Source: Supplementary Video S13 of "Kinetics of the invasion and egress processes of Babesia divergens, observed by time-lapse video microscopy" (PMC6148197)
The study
The authors film live B. divergens in asynchronous cultures of human A+ red blood cells, to describe how the parasites and their host cells behave during the asexual blood cycle, including entry and exit.

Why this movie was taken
It follows one red cell containing two unattached pyriform parasites (pear-shaped cells not joined to each other), one of several parasite arrangements filmed. No drug or genetic treatment is used. Red is PKH26, a lipid dye labelling the red cell plasma membrane. Green is MitoTracker Green, labelling the parasites' mitochondria and so marking the parasites. Grey is bright field. It is a single merged panel, with the infected cell near the centre and other red cells around it. Cells are in suspension at 37 °C and 5% CO2, filmed on a confocal microscope with a 63x oil objective. One frame per 1 s; printed clock 0 to 25 s. No scale bar; uninfected red cells average about 8.2 µm across.

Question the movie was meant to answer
How do the two parasites and the host red cell, including its membrane, shape and size, behave over time?

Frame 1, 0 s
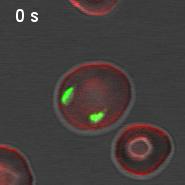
Two *Babesia divergens* parasites share one intact human red cell, in the last part of the asexual cycle before any exit. In this species, a merozoite invades, soon loses its surrounding vacuole membrane, feeds on the host cytosol, and divides by budding into pear-shaped daughters. Those daughters must eventually breach the host membrane and its spectrin skeleton to reach new cells. Two separate pyriforms could be sisters that have come apart or the result of two invasions; one frame cannot tell.

MitoTracker Green marks both parasites strongly, consistent with mitochondria that have taken up the dye, though it does not by itself measure their activity. They lie well apart near the host periphery: one is slender and tapered, the other shorter and two-lobed, perhaps because it is tilted or its mitochondrion is unevenly distributed.

PKH26 traces an unbroken host membrane, so neither parasite has left. The host is rounded and clearly broader than its complete neighbour, and it lacks the sharp central ring that marks that neighbour's dimple. It may have lost some biconcavity or swollen, but orientation and natural size variation could also explain this. The film now tests whether the parasites move, and whether the host deforms, swells or ruptures.

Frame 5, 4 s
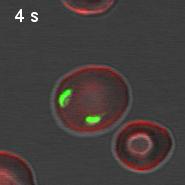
Both parasites stay at their posts beneath the host membrane while their labelled profiles change over a few seconds. The slender one goes from a straight taper to a crescent, with a weakly stained area in its concave side facing the host interior. The other loses its two-lobed outline and becomes a compact rod, keeping a faint narrow tip. The lobes therefore look like a passing view rather than a fixed feature.

Because MitoTracker marks mainly the mitochondrion, the crescent may be that organelle curving along one side of a paler parasite body. The parasites may be flexing or rolling in place, probably by their own motor activity, but slight tilting through the thin optical section could give the same effect.

The host shows no clear swelling and its PKH26 outline remains unbroken, so these small changes neither visibly deform nor breach it. Neighbouring red cells shift independently, as expected in suspension, so only movement relative to the host counts as parasite motility.

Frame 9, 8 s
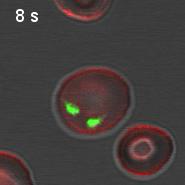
The slender parasite is motile inside the intact host. It holds its place beneath the membrane until 7 s. Then, within about one second, it leaves that spot, swings its long axis by nearly a right angle and comes to lie almost a third closer to its companion, with a shorter, blunter MitoTracker profile.

The companion barely shifts relative to the host and keeps its faint tip, so rotation of the whole red cell cannot explain the move. The jump, roughly 2 µm judged from typical red cell size, follows several seconds of near-stillness and is larger than thermal drift in dense haemoglobin should allow. It is therefore probably driven by the parasite's own actin-myosin motor or by body flexing, and tilting alone is now a weaker explanation for this parasite. What it pushes against is not visible.

The host keeps its size, rounded outline and continuous PKH26 rim, so the cytosol accommodates the turn without visible strain on the membrane. The parasites remain separate, and nothing here shows an attempt to exit.

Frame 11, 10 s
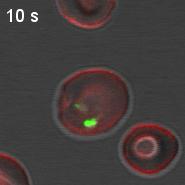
The host red cell now deforms for the first time, beside the motile parasite. At 10 s its rounded contour flattens on that side, and PKH26 marks a patch just inside the rim, bordered by a dark wedge in the cytosol. The membrane has probably buckled or folded inward there. The parasite may be pushing or pulling on it, directly or through the spectrin skeleton, although a local tilt of the host could contribute.

The same parasite shifts slightly inward and turns by 9 s, then within one second dims to a small labelled spot with a pale body trailing toward the host interior. Its companion stays bright, so a general focus shift or bleaching is unlikely. The parasite has probably moved or tilted out of the optical section; sudden mitochondrial dye loss is possible but less likely at this speed.

PKH26 shows no gap and the host has not obviously swollen, so this is deformation without visible rupture or exit.

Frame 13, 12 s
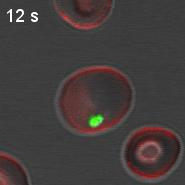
The host red cell regains its rounded outline while the motile parasite disappears from view. The flattened side and inner PKH26 patch are gone by 11 s, so the deformation was brief and reversible. Red cells normally recover from small deformations within a fraction of a second through their spectrin skeleton, so elastic recoil fits, though rolling of the host could also explain it.

The motile parasite is only a pale, almost unlabelled spot nearer the host interior at 11 s, and cannot be made out at 12 s. It has probably continued inward and out of the optical section, since PKH26 shows no gap and no parasite appears outside. Its companion stays beneath the membrane and becomes two-lobed again, while its MitoTracker signal rises by about half to 12 s. This may be another view of one parasite, or partial overlap by the missing one.

PKH26 haze now covers only one half of the host, and the paler dimple at its centre is fading. The section may cut obliquely through a tilted or dished membrane, or the cell may be starting to thicken so that its broad faces leave the section. The profile is only about 5% smaller in area than at the start, and nothing yet indicates swelling or lysis.

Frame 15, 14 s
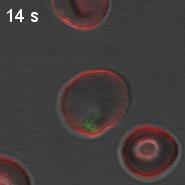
The host red cell deforms again and starts to lose its flat shape, which may mark the start of egress. By 13 s brightly labelled parasite material has moved outward until its MitoTracker signal overlaps the PKH26 rim, and the adjacent contour flattens. By 14 s that flattening has become an inward notch beside a blunt bulge. Probably a parasite pushes the membrane out, or pulls on it through the spectrin skeleton.

The labelled material at 13 s is a bright mass with a dimmer patch behind it, and together they carry about as much MitoTracker signal as both parasites did at the start. The missing parasite has therefore probably rejoined its companion here, so which one presses on the membrane cannot be told. By 14 s only weak, speckled signal remains, most likely because both lie largely outside the optical section.

The pale central dimple is gone at 13 s and the interior becomes evenly grey, the PKH26 haze disappears, and the bright fringe around the host is lost on one side, then gives way to a dark one there. The neighbours keep theirs. The host is therefore probably thickening and rounding, not just tilting. In *B. divergens*, rounding follows local deformation within a few seconds and probably reflects permeabilization of the red cell [PMC12872469]. The interior is still darker than the medium, so much haemoglobin remains, and no parasite appears outside.

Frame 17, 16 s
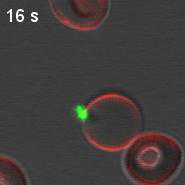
The host red cell rounds up, and parasite material emerges at its surface within the next second: this is egress. By 15 s the notch and bulge are gone and the host is a smooth circle roughly a tenth narrower, with MitoTracker still inside. By 16 s the labelled mass lies mostly outside the PKH26 rim, which is weak or interrupted beside it, and a small dark patch just inside may be a part that has not yet left.

A disc that rounds narrows without losing membrane area; a flat disc becoming a sphere could fall to about 70% of its width. This host keeps roughly 85%, so rounding is probably partial and needs no loss of membrane. Water entry through a permeabilized membrane is the likely cause. It need not come from parasite movement, since *B. divergens* stopped by an actin inhibitor still permeabilizes and rounds its host but cannot escape [PMC12872469].

The interior is still slightly darker than the medium at 15 s and paler at 16 s, which fits haemoglobin beginning to leave, though rounding also changes contrast. The host also jumps nearly 4 µm, shoving its neighbour, while the parasite mass shifts far less. Recoil from the exit or escaping contents could drive this. The mass carries almost as much MitoTracker signal as both parasites together, but its irregular shape cannot show whether one or both have left.

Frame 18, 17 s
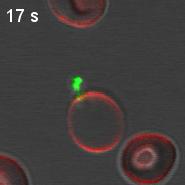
The parasite material is now clear of the host red cell but not fully detached. In one second its MitoTracker signal goes from touching the rim to about 2 µm beyond it, still joined by a thin, faint strand ending in a labelled patch on the rim. The strand could be the parasite's narrow trailing end or a second parasite mostly out of section; a pulled membrane tether alone should not carry MitoTracker.

The contact point has swung roughly 45° around the host, which itself shifts about 2.5 µm away from its neighbour, so the host has probably rolled or the parasite has glided along it.

The host stays contracted, with a profile well over a quarter smaller in area than at the start, and has become slightly oval. Its interior has paled further and now almost matches the medium while the neighbour stays dark, strengthening haemoglobin loss. PKH26 is now traceable past the contact. Because both flanks are dim in both frames, the weak rim I noted at 16 s may reflect dye orientation rather than a hole. No labelled parasite is visible inside, but whether both left remains unresolved.

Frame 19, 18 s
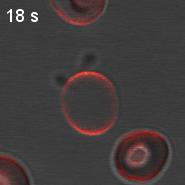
Both parasites now appear to be outside, leaving the host red cell as an empty ghost. Two separate dark bodies lie about 5 µm apart, one against the host's outer surface and the other 1 to 2 µm beyond it. Neither shows MitoTracker signal, but both look blurred in bright field, so they have probably drifted out of the confocal section rather than lost dye at once. Their number and position fit the two pyriforms, and this favours reading the strand at 17 s as part of a second parasite.

PKH26 traces a closed, slightly oval rim around a pale, empty interior, so the membrane has neither fragmented nor curled away, unlike in *Plasmodium falciparum* egress. The exit site may be small, resealed or out of section.

The ghost moves nearly 3 µm toward the parasites' side, more than its neighbours do. Recoil from exit would not predict that direction; residual attachment or local flow could.

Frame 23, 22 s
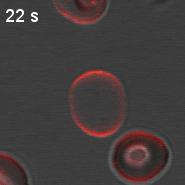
The two parasites are now free, separate cells moving away from the ghost in different directions. By 19 s the one that had touched the host has cleared its surface, and the gap between the pair grows from about 5 to 18 µm by 20 s. One of the dark bodies shows a faint MitoTracker signal at 21 s, which supports their identity as parasites.

Each covers roughly 3 to 5 µm per second without a steady slowdown, while the red cells move far less. That is too fast and directed for Brownian drift, and ejection would not carry them, because drag stops cells this small almost at once. They are probably motile. The same study's Supplementary Video S1 reports a free *B. divergens* merozoite averaging 2.4 and reaching 5.4 µm per second, faster than the 1.2 µm per second measured for gliding *Babesia bovis* merozoites [PMC3323635]. Gliding needs a surface, though, and none is visible, so local flow remains possible. By 22 s at most a blur at the field edge remains, and no re-invasion was seen.

The host persists as a pale, slightly oval ghost with a closed PKH26 rim and no fragmentation. Its interior now matches the medium, so most of its haemoglobin has gone within a few seconds of exit. Its dim flanks keep the same orientation, favouring dye orientation over holes.

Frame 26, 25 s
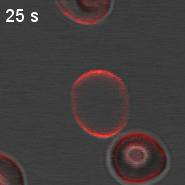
The host red cell is now a passive, emptied ghost. Its PKH26 rim stays closed and slightly oval, and its interior still matches the medium. The adjacent uninfected cell keeps a dark, haemoglobin-rich body and a clear dimple, so the pale interior reflects lost contents rather than focus. Membrane and probably some spectrin skeleton hold the ghost together; in other *B. divergens* cells the permeabilized host also stays intact, with its stained skeleton in place [PMC12872469]. Whether the exit pore has resealed cannot be seen.

The ghost's profile broadens slightly, by about 6% in area between 22 and 25 s, while its neighbour's does not. Since its contracted minimum at 16–17 s it has regained nearly a fifth. It is probably relaxing towards a flatter shape, although settling or tilting through the optical section could do the same. Judged against its neighbour, it is now about 8.5 by 10.5 µm. It is still smaller in profile than the host was at the start, but far larger than the 6.5 µm sphere that a normal red cell's membrane would make, so it is not a tight sphere.

It drifts to near-contact with its neighbour, as passive cells in suspension do. The last blur at the field edge is gone by 24 s, so the parasites' fate, including any re-invasion, remains unknown.

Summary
*Babesia divergens* multiplies inside a red cell, and its daughters must break the host membrane and spectrin skeleton to infect new cells. Here, two separate pyriforms sit near the periphery of an intact host at 0 s. From about 8 s one parasite turns and moves inward. The host contour flattens beside it at 10 s and recovers by 11 s, as an elastic skeleton would allow. By 13 s MitoTracker-labelled material, probably both parasites together, reaches the rim, which is notched and bulging at 14 s. The host loses its dimple at 13 s and contracts to a smooth circle by 15 s, probably because its membrane has become permeable.

MitoTracker-labelled material appears outside at 16 s, still joined to the host by a thin strand at 17 s. By 18 s two bodies, probably both pyriforms, lie outside. By 20 s they are far apart and leaving, probably under their own motility, although flow is not excluded. The host remains until 25 s as a pale ghost, outlined by PKH26, that has lost most of its haemoglobin. The film shows neither the exit pore nor any re-invasion.

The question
Partly answered. The parasites change position and apparent shape, the host deforms locally beside them (10 and 13–14 s), and both leave almost together (16–18 s). The host starts broad, with a profile about a third wider than its neighbour's. Its profile area falls by about a quarter by 15 s and is smallest at 16–17 s (nearly 30% below the start). It then regains part of that, ending as a slightly oval ghost about 15% below its starting area. It does not swell beyond its starting profile, fragment or curl away, and PKH26 traces a closed rim afterwards. The exit itself is unclear: one optical section per second misses the breach, true volume and some parasite movements. Identifying both exited bodies as the original pair is likely but rests mainly on bright field, with only a faint MitoTracker signal from one of them at 21 s.

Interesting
1. Rounding comes before visible exit, and most of the paling comes after rounding. The interior is still darker than the medium at 14–15 s and matches it by about 19 s. The paired parasite of Supplementary Video S11 shows the same order: its host contracts, then the parasites leave and the interior pales. The membrane may therefore leak small solutes and water before haemoglobin escapes, perhaps through small pores before a larger breach. Confidence is moderate for the order, low for the pores. Test: film haemoglobin absorbance and entry of differently sized fluorescent dextrans at high speed.

2. The host contracts, yet its rim looks closed, and it partly broadens again after exit. Partial rounding of a flat disc, followed by relaxation, would explain this without membrane loss; vesicle shedding is not needed. Confidence is high for the contraction, moderate for the later broadening, low for the cause. Test: fast three-dimensional imaging, then adding dextran after exit.

3. One parasite stirs several seconds before the other, yet both appear outside within about two seconds. One may permeabilize the host for both: in this species, entry of extracellular calcium through a lysed host is enough to make parasites motile [PMC12872469]. A shared signal or a shared opening is also possible. Confidence is moderate for the near-synchrony, low for its cause. Test: image calcium in both parasites of many doubly infected cells and ask whether host permeabilization precedes the second parasite's response.

